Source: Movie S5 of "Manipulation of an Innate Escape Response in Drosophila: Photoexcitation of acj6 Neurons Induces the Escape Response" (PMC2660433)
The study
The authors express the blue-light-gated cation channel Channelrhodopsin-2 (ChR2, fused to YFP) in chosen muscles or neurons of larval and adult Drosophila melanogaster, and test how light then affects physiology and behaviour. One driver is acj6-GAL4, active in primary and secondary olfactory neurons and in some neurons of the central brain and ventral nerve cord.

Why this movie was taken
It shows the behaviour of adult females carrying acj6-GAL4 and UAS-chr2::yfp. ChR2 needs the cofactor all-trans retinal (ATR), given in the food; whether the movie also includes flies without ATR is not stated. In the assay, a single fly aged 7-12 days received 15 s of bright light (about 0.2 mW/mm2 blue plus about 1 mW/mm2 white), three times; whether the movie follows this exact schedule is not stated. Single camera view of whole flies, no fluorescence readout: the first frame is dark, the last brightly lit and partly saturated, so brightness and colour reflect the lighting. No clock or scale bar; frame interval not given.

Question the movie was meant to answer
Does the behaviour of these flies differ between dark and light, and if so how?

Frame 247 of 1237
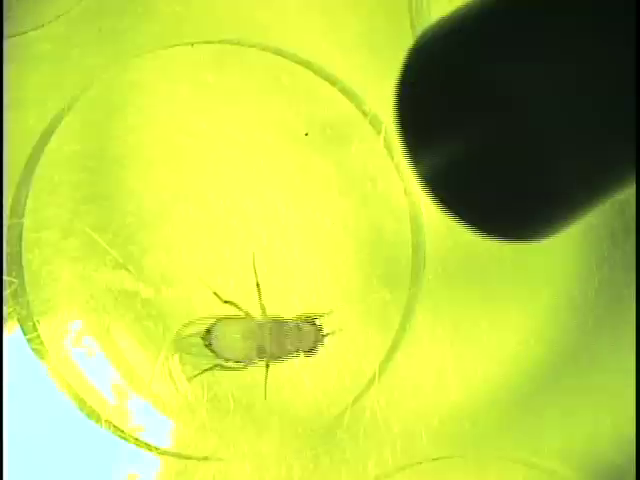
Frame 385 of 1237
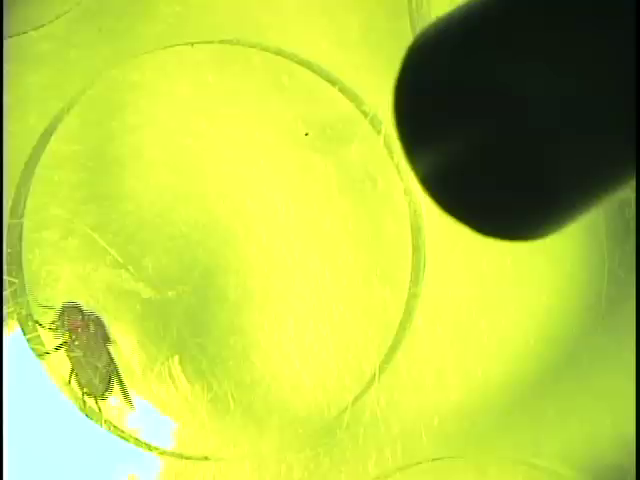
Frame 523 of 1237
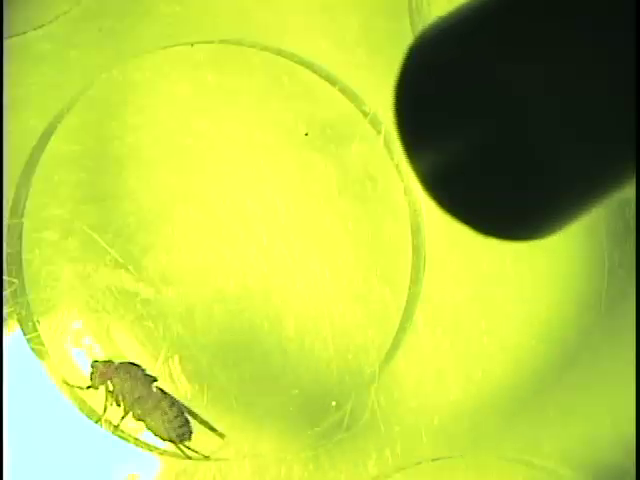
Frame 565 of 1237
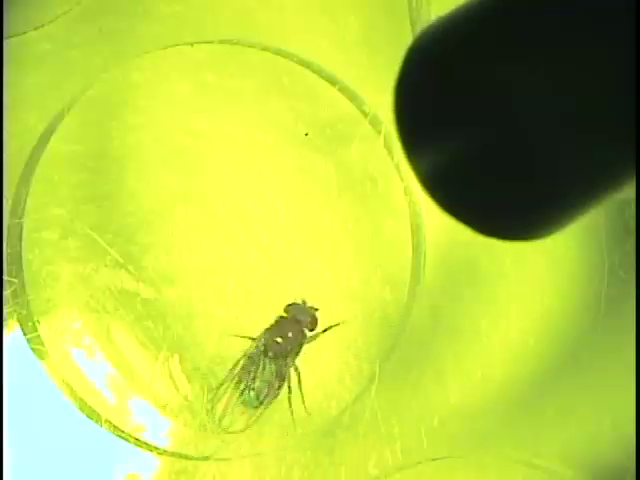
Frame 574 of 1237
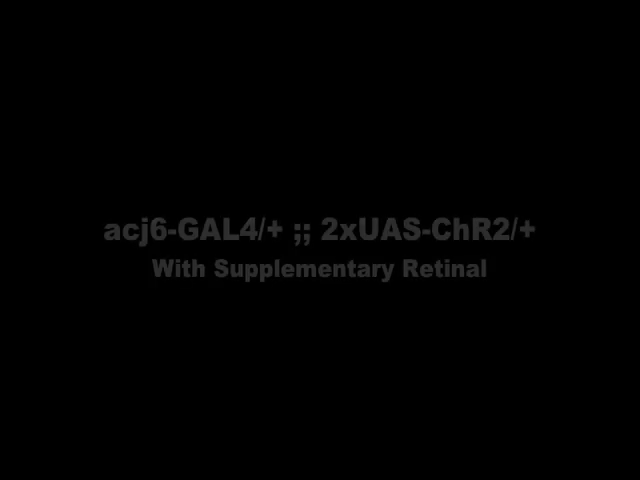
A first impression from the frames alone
The light field differs visibly between the control and retinal-fed recordings. Seen: in the retinal-fed recording a second lamp tip intrudes at the chamber edge, a large area of the chamber is saturated, and the chamber sits differently in view. The control recording has only a small saturated corner, and that lamp is outside the view. The notes compare the two flies as if they received the same kind of light. Inference: different irradiance, direction or warmth could contribute to the behavioural contrast. Different camera exposure could also explain part of the saturation.

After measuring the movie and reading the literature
Two fly clips were lit and framed differently
The single clip of a retinal-fed fly was filmed with one lamp reaching much further into the view and with higher apparent brightness than the single unfed clip, even before the light came on, so the two clips are not a light-matched pair; whether this affected the flies' behaviour is untested.

Movie S5 contrasts one fly without retinal, which walks in the light, with one fed retinal, which moves in rapid bursts. The first reader noticed that the two clips are not lit alike. That is correct, for this one pair of one.

The tests that would decide whether it matters, light and temperature at the fly or the two diets under swapped lighting, cannot be run on a movie. So the effect on behaviour is untested.

What is seen: inside the chamber, hard-clipped pixels go from 1.4% to 43%. The mismatch exists before the stimulus: the fly's body reads 30 against 68 in the dark, and 147 against 202 when lit. It is uneven, about 2.8-fold on the chamber's left and 1.2-fold at lower right, so one exposure change would not produce it, although camera settings may also differ.

I first thought that the second lamp appeared only because the view had shifted. A direct test went against that. The right lamp moved by about (+96,-24) px, while the lower-left light fits best at about (+145,-170) px. The fit is rougher (r = 0.78 against 0.94), but the light clearly reaches further into the chamber in the retinal clip. When the fly crosses that lamp, clipped areas elsewhere lose their clipping, so this lamp supplies much of the extra brightness. The retinal-fed fly may well have had more light; how much is unknown, because the image is clipped and the camera may not register the blue stimulus.

Did this cause the jumping? The evidence in the movie is thin but points away from it. The unfed fly was beside its own brightest corner in 24 of 107 lit samples, and in the frames viewed there it stood or walked; that patch may be a reflection. The retinal-fed fly stayed in place beside the lamp patch in 12 of 12 dark frames viewed, under dim light. My automatic jump counts were faulty and are discarded.

Paired movies S1 and S4 are closely matched in lit brightness (0 of 2 repeat the mismatch), on a different set-up. The paper states one nominal dose and does not mention the mismatch. Its conclusion rests on blind counts, N>18: about 4.7 jumps against about 0.4 without retinal and 0.2-1 in retinal-fed flies lacking either transgene. That controls should get the same light is a published rule (PMC4371169).

Verdict: a real recording mismatch, useful as a caution about using S5 as a matched comparison, and not evidence against the published result.

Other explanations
1. Camera exposure, iris or gain alone explains it (about 7%). For: fly and background are both brighter already in the dark; the body ratio is smaller lit (1.4) than dark (2.3), though compressed by clipping. Against: uneven ratio 0.95-3.0, displaced light, and noise at matched grey level slightly lower in +ATR (6.9 v 8.3). A settings change in addition to the lamp change is not excluded.
2. The +ATR fly received materially more light (about 65%, compatible with the best explanation). For: lamp light further into the chamber, uneven brightening. Against: clipping and unknown camera settings prevent measurement; the yellow-green view suggests a filter, so blue may not be seen (inference).
3. The extra light, glare or warmth caused a substantial part of this clip pair's jumping contrast (about 8%). For: diet and light field are fully confounded in 1 of 1 pair; the paper names overheating as a general limit. Against: blind counts with both genetic controls on ATR; no jump in the -ATR fly near its bright corner.
4. View shift only, lamps fixed as a pair (about 5%). Against: failed its test.
5. A second lamp used only for +ATR (about 8%). Against: the bright lower-left patch is also in the -ATR clip, dark and lit.

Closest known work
PMC4371169 (opened, search-word passages): nearest; says light and heat can themselves alter neurons and behaviour, and that controls should receive light delivered in the same manner. Same concern, general rule. What is left as new is only the measured instance in this one movie. PMC2660433 (source, opened): same assay with blind counts and genetic controls; no mention of the mismatch. PMC6751372 (not opened; abstract opening): blue light alone changes gene expression in mouse cultures; related only in kind. PMC4486997 (not opened; abstract opening): tracking under shadows and on/off light; method only. Five searches showed no comment on this movie's lighting.

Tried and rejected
Lamps moved as a rigid pair, so the second lamp is only a framing effect: rejected by its own test. The chamber offset relative to the right lamp (0.14-0.21 radius) stands but does not describe the lower-left lamp.
Automatic jump counts (20 of 144 +ATR, 0 of 106 -ATR large steps; Fisher test): rejected. The tracker sometimes followed the shadow (961-964), and three 'jumps' in the -ATR dark segment were a still fly. The comparison of jumps on and off clipped places (6 of 45, 14 of 99) falls with it, as do tracker-based body brightness and dark-segment step sizes. By eye, fast displacements in +ATR (904-910-916, 1108-1123) v smooth walking in the -ATR frames sampled; no full manual jump count was made.
Blue channel as stimulus dose: rejected, colour clipping.
Assumed-gamma linearisation: not used, camera curve unknown.
Response latency at light onset: not usable; in both clips the fly's position and view change between the last dark and first lit kept frames (244/247, 802/805), consistent with an edit cut or a movement not caught (every third frame kept).
Registering frames to make the dark ratio uniform: failed in all three frames of reference (CV 0.35-0.39).

